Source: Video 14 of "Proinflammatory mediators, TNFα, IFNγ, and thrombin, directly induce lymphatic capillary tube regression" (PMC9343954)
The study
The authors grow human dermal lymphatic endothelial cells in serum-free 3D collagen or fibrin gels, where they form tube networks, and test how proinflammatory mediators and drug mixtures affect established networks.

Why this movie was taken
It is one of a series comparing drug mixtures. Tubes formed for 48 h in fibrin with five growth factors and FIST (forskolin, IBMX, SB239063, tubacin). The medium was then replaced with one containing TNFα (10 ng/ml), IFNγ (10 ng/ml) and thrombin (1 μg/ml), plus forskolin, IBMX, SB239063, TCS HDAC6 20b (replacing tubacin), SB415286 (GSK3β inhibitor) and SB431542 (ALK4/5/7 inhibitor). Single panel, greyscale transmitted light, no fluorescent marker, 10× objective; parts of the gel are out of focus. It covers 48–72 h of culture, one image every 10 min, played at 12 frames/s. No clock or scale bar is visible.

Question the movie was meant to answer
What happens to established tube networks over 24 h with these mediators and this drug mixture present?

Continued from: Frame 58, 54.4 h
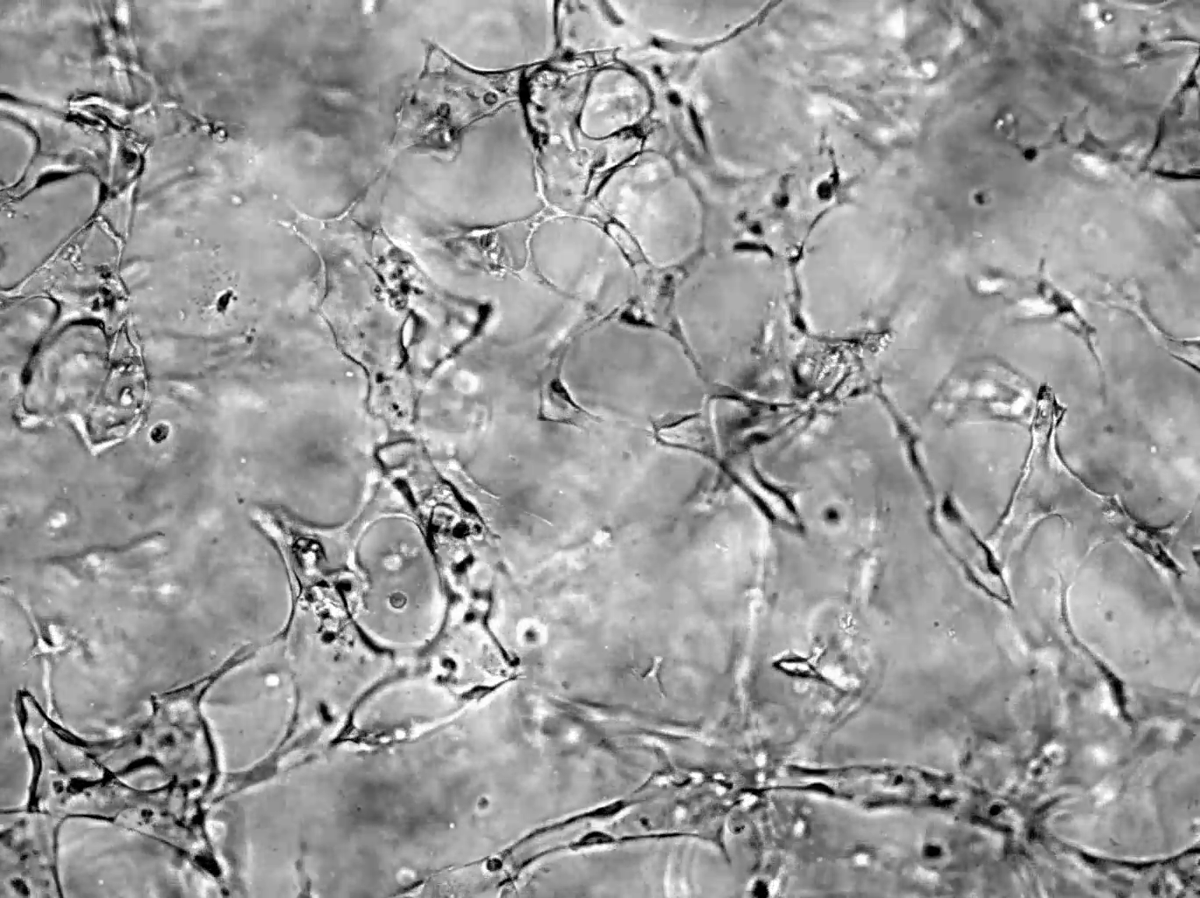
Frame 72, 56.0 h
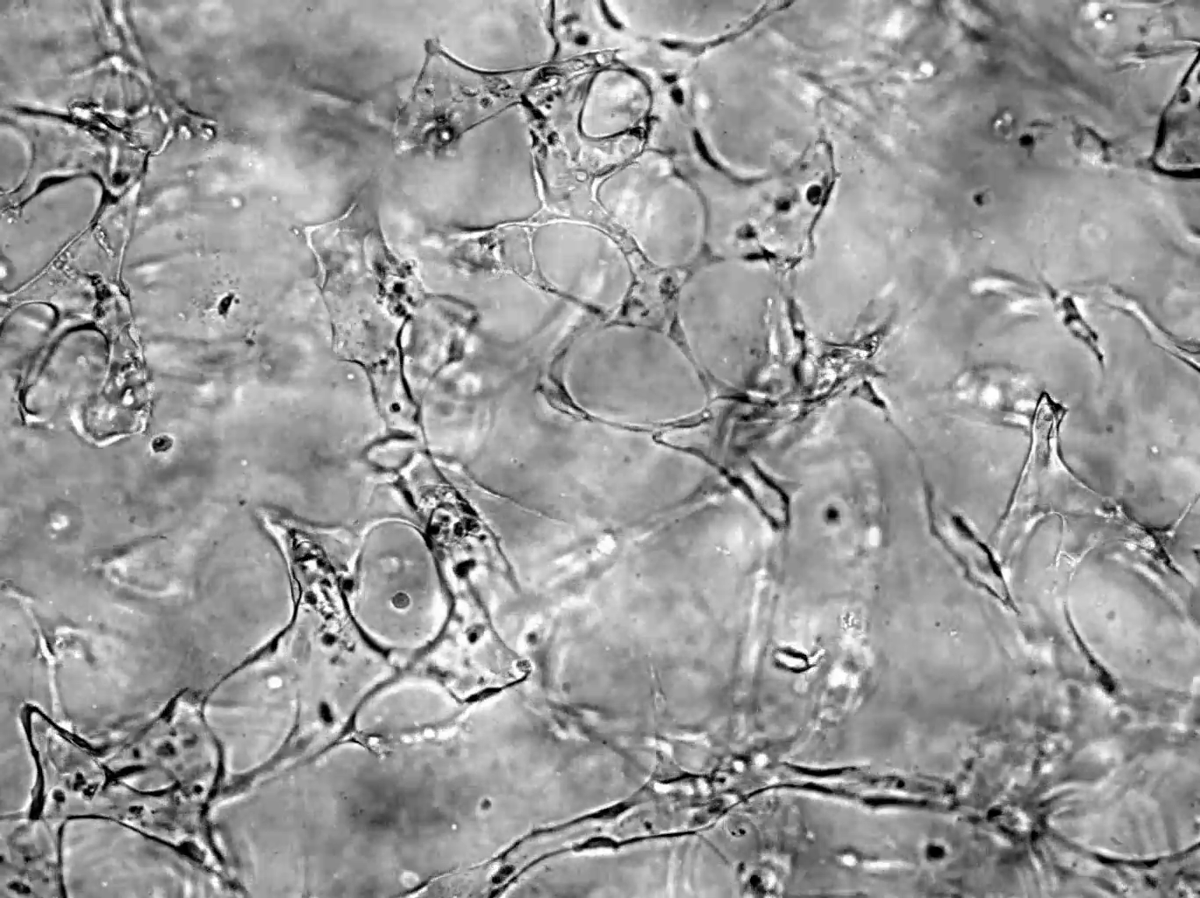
The endothelial cells repair the broken lower wall of the central ring, so the earlier rupture was reversible and the network can still rejoin lost contacts eight hours into the recording. The left corner cell flattens its thick body along the opening and extends toward the forked end opposite. A thin line joins the two by about 54.7–54.8 h, about an hour after the break; it then thickens, and by 56.0 h the wall is a continuous, smooth curve, with the corner's leftover spike withdrawn. Actin-driven protrusion probably brought the cells together before new junctions took up tension. In other endothelia, cAMP acting through Epac and Rap1 favours such junction formation, but this movie cannot isolate that effect.

The upper-right node regains its smooth concave edge, so its earlier loss was temporary. The fork at the central cord tip closes across its end by 55.7–56.0 h.

Turnover continues elsewhere: the link from the left-central cord up to the sheet-like cell at the edge of the upper network, double-edged until about 54.9 h, thins to one faint line. The right-hand strand thins above its lower cell body to a fine thread, the left-central flap largely withdraws, and both isolated cells shorten. The long lower segment remains extended.

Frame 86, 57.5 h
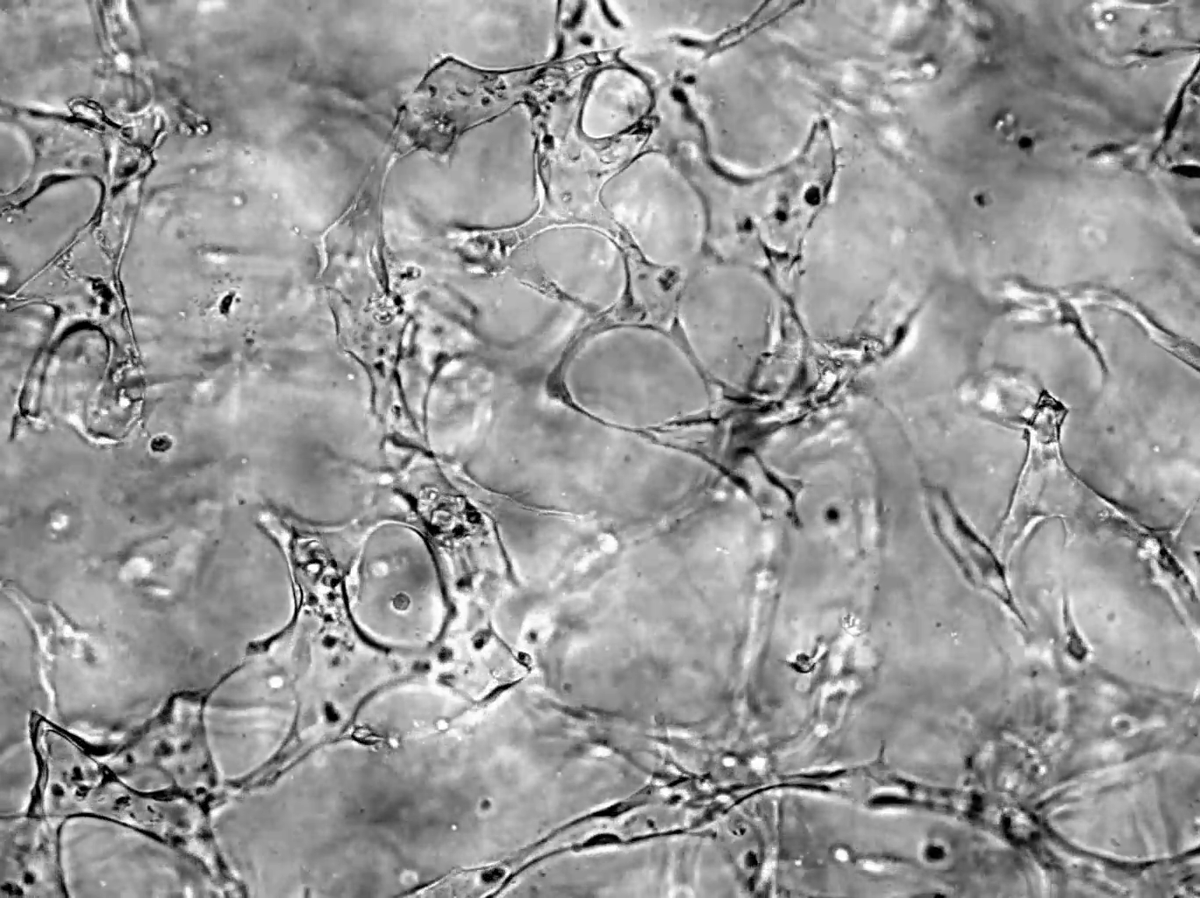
The network rebuilds one connection and loses another, so its cells are still changing partners nine and a half hours into the recording. The link between the sheet-like cell at the edge of the upper network and the left-central cord was present at 48 h and has thinned to a barely visible strand. From about 56.4 h the cord's broad end is drawn upward and the sheet-like cell extends down, and by 57.3–57.5 h they are joined by a long, taut, two-edged bridge. A focal shift may sharpen it, but both ends also change shape. This probably reflects actin-driven protrusion followed by adhesion, then tension straightening the contact.

The right-hand strand does the opposite: its fine thread to the central junction fades by about 57.0 h, leaving its lower cell as a tapered spindle. That cell does not fragment, which favours detachment or extreme thinning over death. On the lower wall of the right-hand opening, a dark cell with a long upward tail starts to lift off after 57.0 h.

The repaired ring wall holds, pulled straighter from its thickened left corner. The central cord tip narrows to a point near 56.7 h, then reopens into a fork, continuing its cycle. The long lower segment remains extended.

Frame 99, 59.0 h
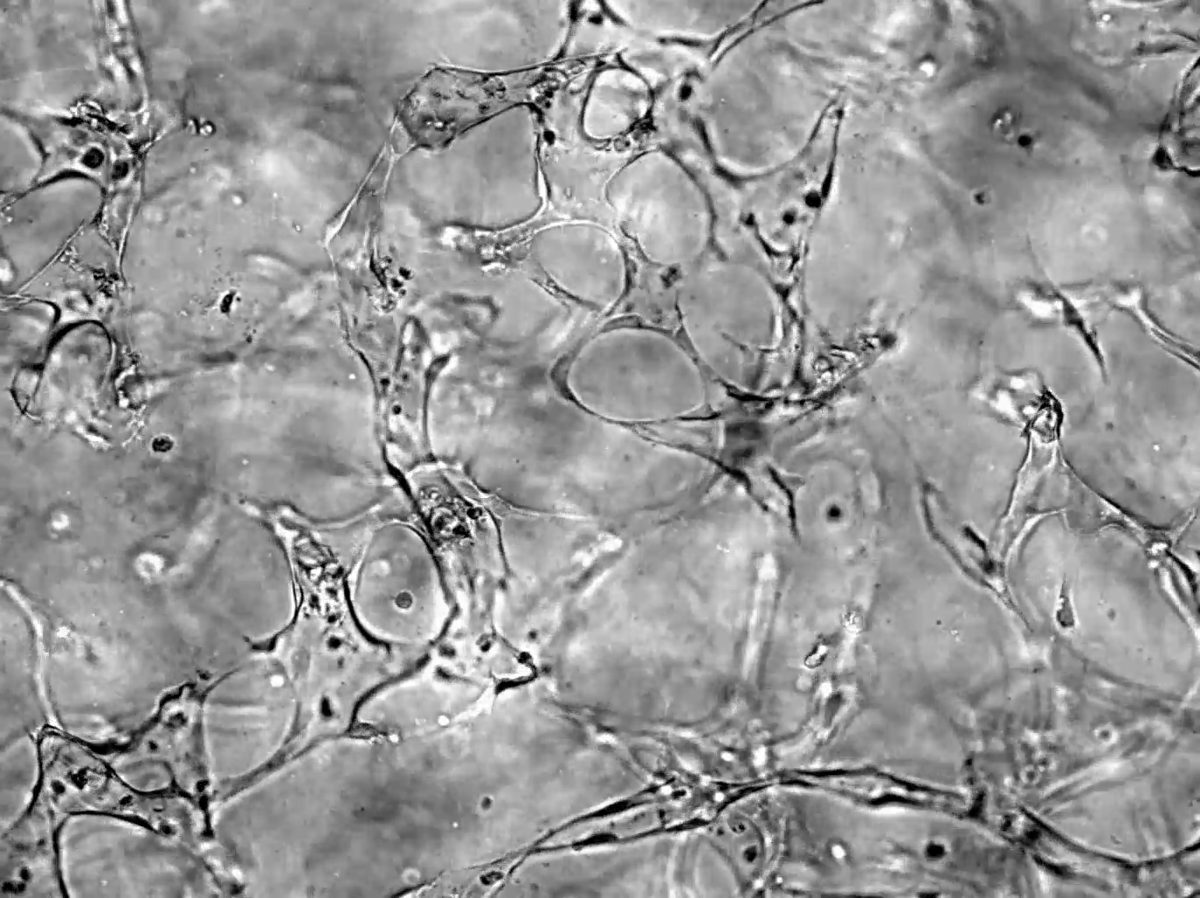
The cells thicken the rebuilt bridge eleven hours into the recording, supporting the view that it is a real cell–cell contact and not just a focal effect. At first, the sheet-like cell's outer spike points toward the left-central cord. Over the next hour or so its edge thickens and straightens, and by 59.0 h it runs almost continuously into the cord's outer margin, giving the bridge a firm second side. This probably reflects protrusion followed by adhesion, with tension then straightening the edge.

In the right-hand opening, the dark cell leaves the lower wall by about 58.0 h and climbs into the open fibrin behind its leading tail, with a smooth, unfragmented body. It is migrating, which needs coordinated protrusion, adhesion and rear release, so these cells remain capable of more than holding still.

Free edges keep cycling. The lower-centre cell branches out near 58.3–58.5 h, then compacts again, while the right-hand spindle opens into a fork without fragmenting. The repaired ring wall holds and its left corner rounds off, suggesting that tension is more evenly shared there. The long lower segment remains extended, with no collective contraction.

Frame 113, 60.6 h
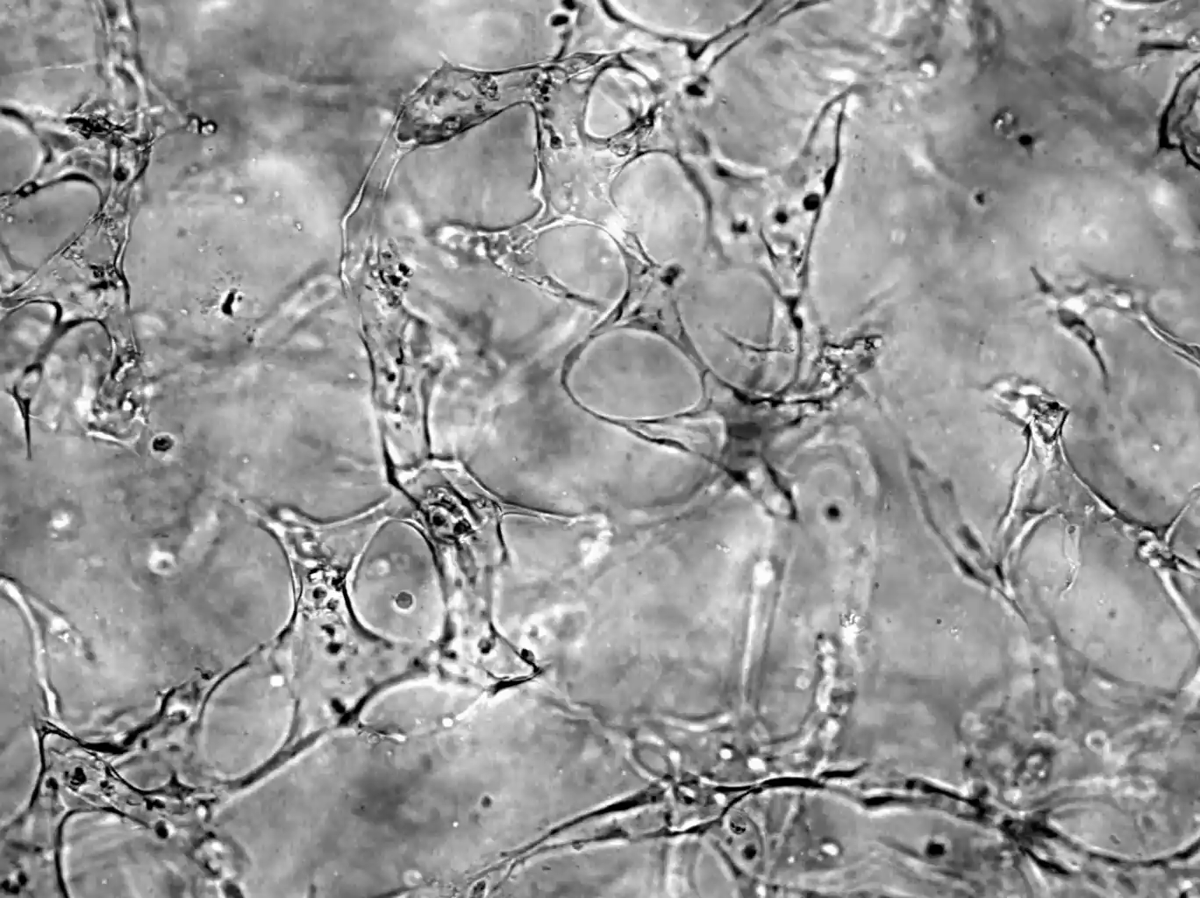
The cells consolidate the rebuilt bridge twelve and a half hours into the recording, which suggests it now bears load. The angular outer corner between the sheet-like cell and the left-central cord is drawn inward and smoothed, until by 60.3–60.6 h one continuous edge runs down the cord. New junctions and adhesions probably share the tension along that margin.

The cell climbing across the right-hand opening detaches its rear, stretches into a slender rod by about 59.9 h, and reaches the opening's upper margin near 60.3 h, where it thins to a pale ribbon. It has probably crossed the fibrin to join the cells there, although contact in depth is unproven. The lower-centre cell stays compact to 59.4 h; after that an out-of-focus, beaded strand occupies its place, so it may have joined that strand or left the focal plane.

Free ends continue to explore. The far-left cord's hooked tip drives a sharp spike into the fibrin from about 60.0 h, while the central cord tip loses much of its fork. The right-hand spindle closes its fork and by 60.6 h sends a thin thread toward the central junction, possibly rejoining it, though focus could contribute.

The repaired ring wall and long lower segment hold, so collective contraction is still absent.

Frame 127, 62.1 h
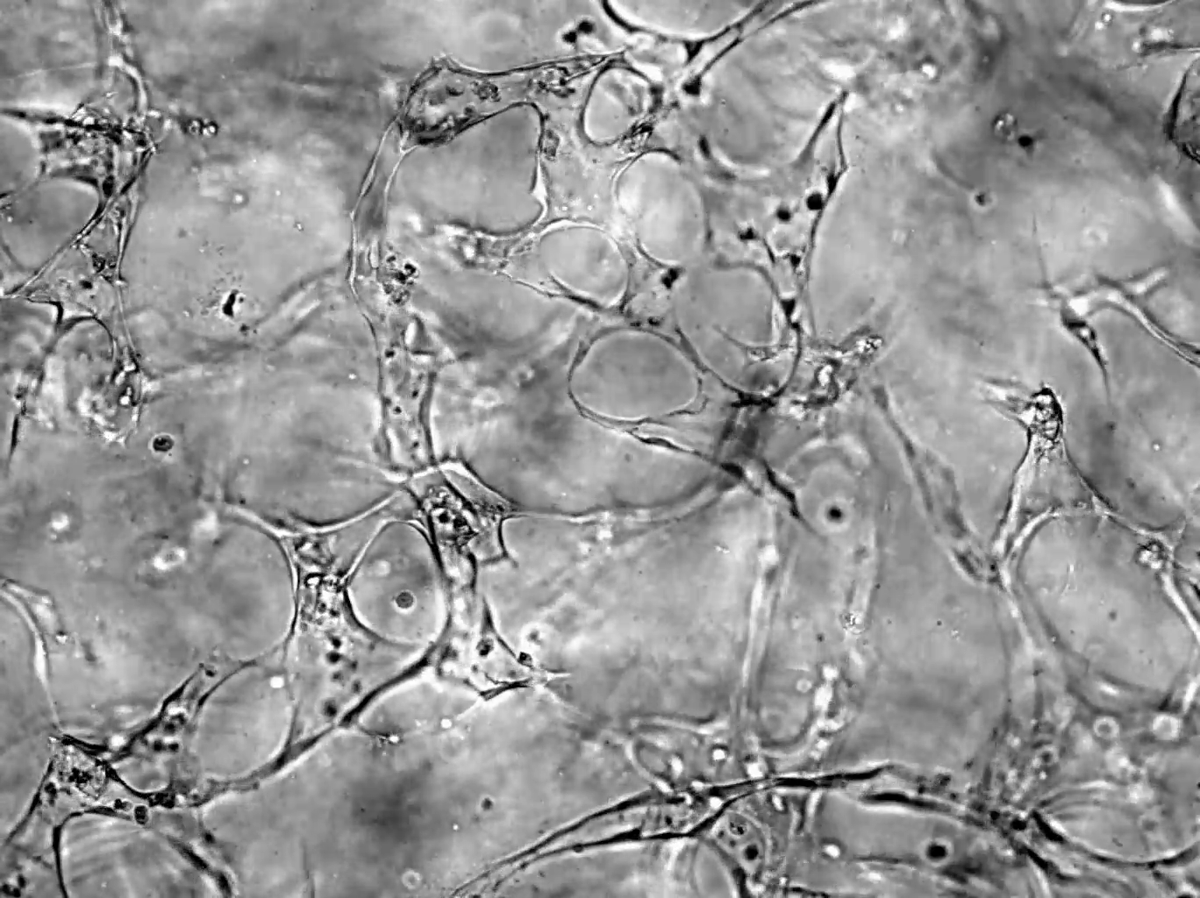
The endothelial cells are adding cross-links between cords fourteen hours into the recording, so the network is still building as well as holding. From the node at the base of the left-central cord, a side process that stopped short at 60.6 h becomes continuous with a faint strand from the central junction by about 61.3 h, and stays a smooth, taut curve to 62.1 h. Protrusion followed by junction formation probably made this link, although focus may have hidden part of it earlier.

The faint process from the left-central cord can now be followed to the rounded end of the far-left cord from about 61.1 h, making contact there more likely, though still out of focus. The right-hand strand's thin upper thread widens into a two-edged band close to the central junction, which favours regrowth.

Elsewhere, the far-left spike fades after 61.1 h. In the right-hand opening, the ribbon left by the cell that climbed across shortens to a short thread by 61.3 h and fades by about 61.7 h, leaving a smooth, rounded edge; the cell has probably been taken into that margin, since no debris remains in the gel. The repaired ring wall and long lower segment hold.

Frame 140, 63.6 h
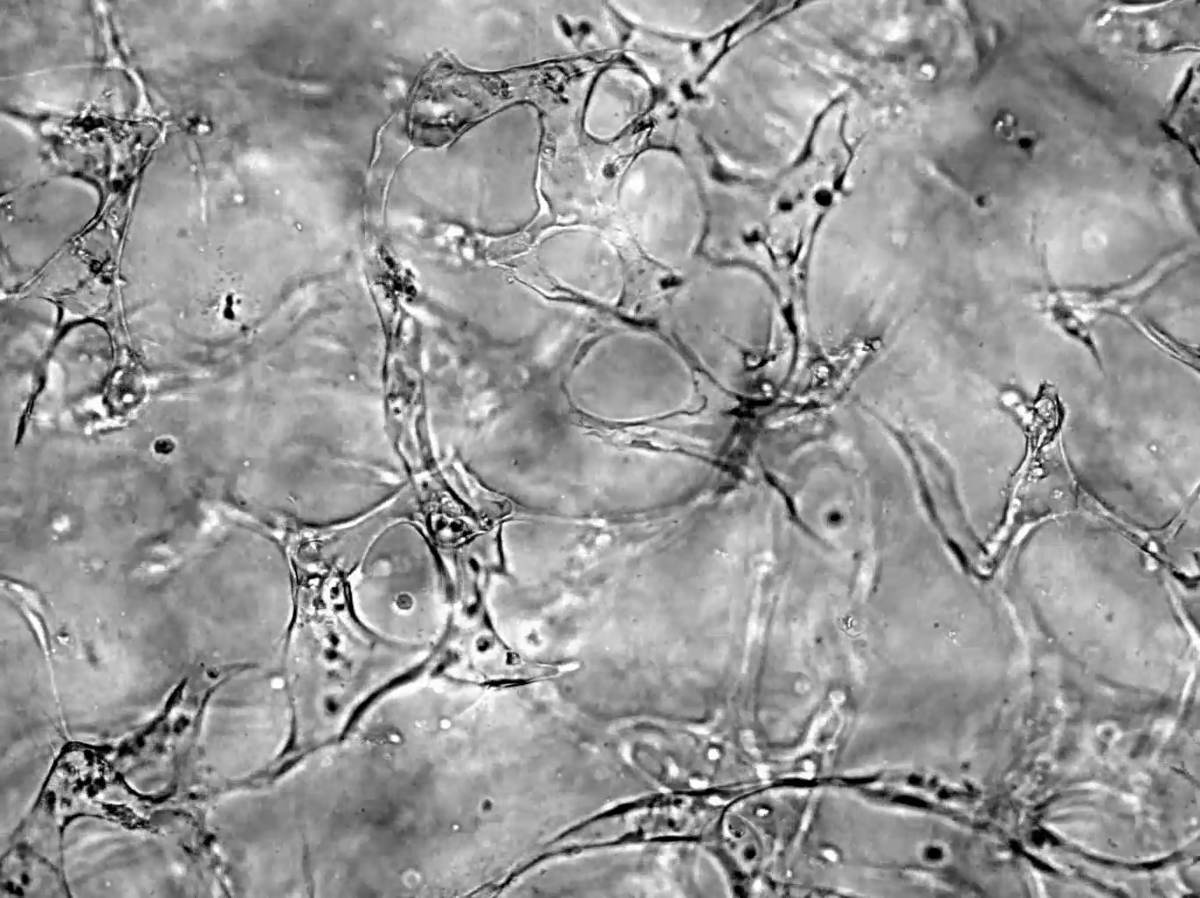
The network shifts from adding links to reshaping them under load, with no sign of collective contraction at fifteen and a half hours. The left-central cord slims and straightens as its lower flank draws in, and the node beneath splays into a sheet with two parallel edges. The cross-link from this node to the central junction persists but is fainter, so its strength is uncertain. Tension is probably being redistributed along the connected cells.

Beneath the central ring, a process pulls away from the left corner by about 62.8 h, then spreads back as a thin, pale sheet by 63.6 h; the ring stays closed. The right-hand strand broadens into a clear two-edged band joined to the neighbouring cord, supporting regrowth, though sharper focus contributes and contact with the central junction remains faint.

The central cord tip exchanges its fork for one longer point, and the far-left cord sends out a thick, dark process. Such coordinated extension argues against spreading toxicity.

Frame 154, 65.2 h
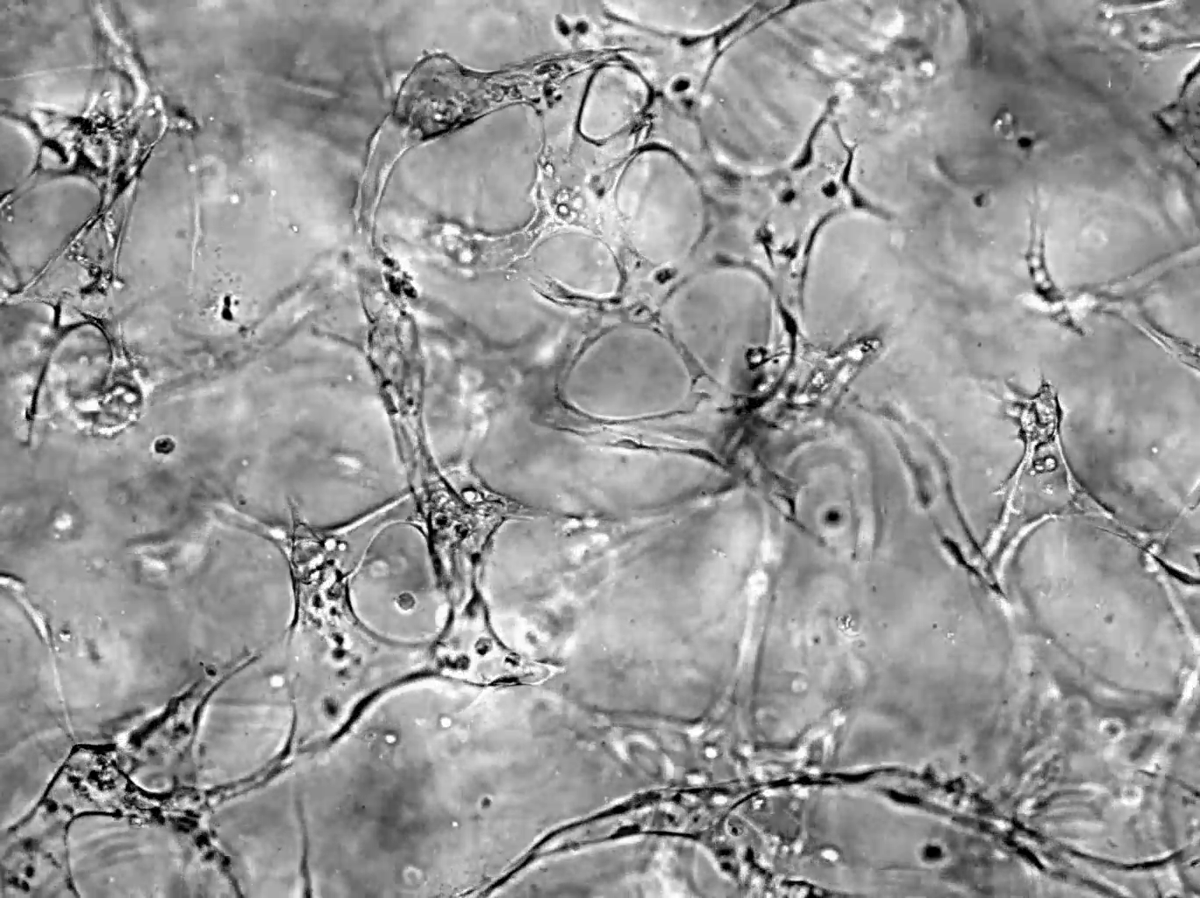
The network loses a connection beside the central ring, seventeen hours in, but does not contract collectively. The strand closing the lower left of the oval opening above the ring is still joined to its neighbour at 63.8 h. Its outer end comes free by about 64.4 h, then shortens as a fork, leaving that opening unsealed. Tension probably exceeded adhesion at this contact; the strand does not fragment. Beneath the ring, the pale sheet extends into a pointed process past the ring's left corner, so protrusion continues nearby.

Cells in the junction above the break develop refractile, rounded bodies from about 64.4 h, and similar ones become clearer in the right-hand cord tip and the far-left cord's rounded end. These may be vacuoles, from macropinocytosis or lumen formation, or early stress; focus could exaggerate them, but they leave toxicity an open question.

The node below the left-central cord gathers its splayed sheet into a compact mass, and the central cord tip shortens. The ring and long lower segment hold.

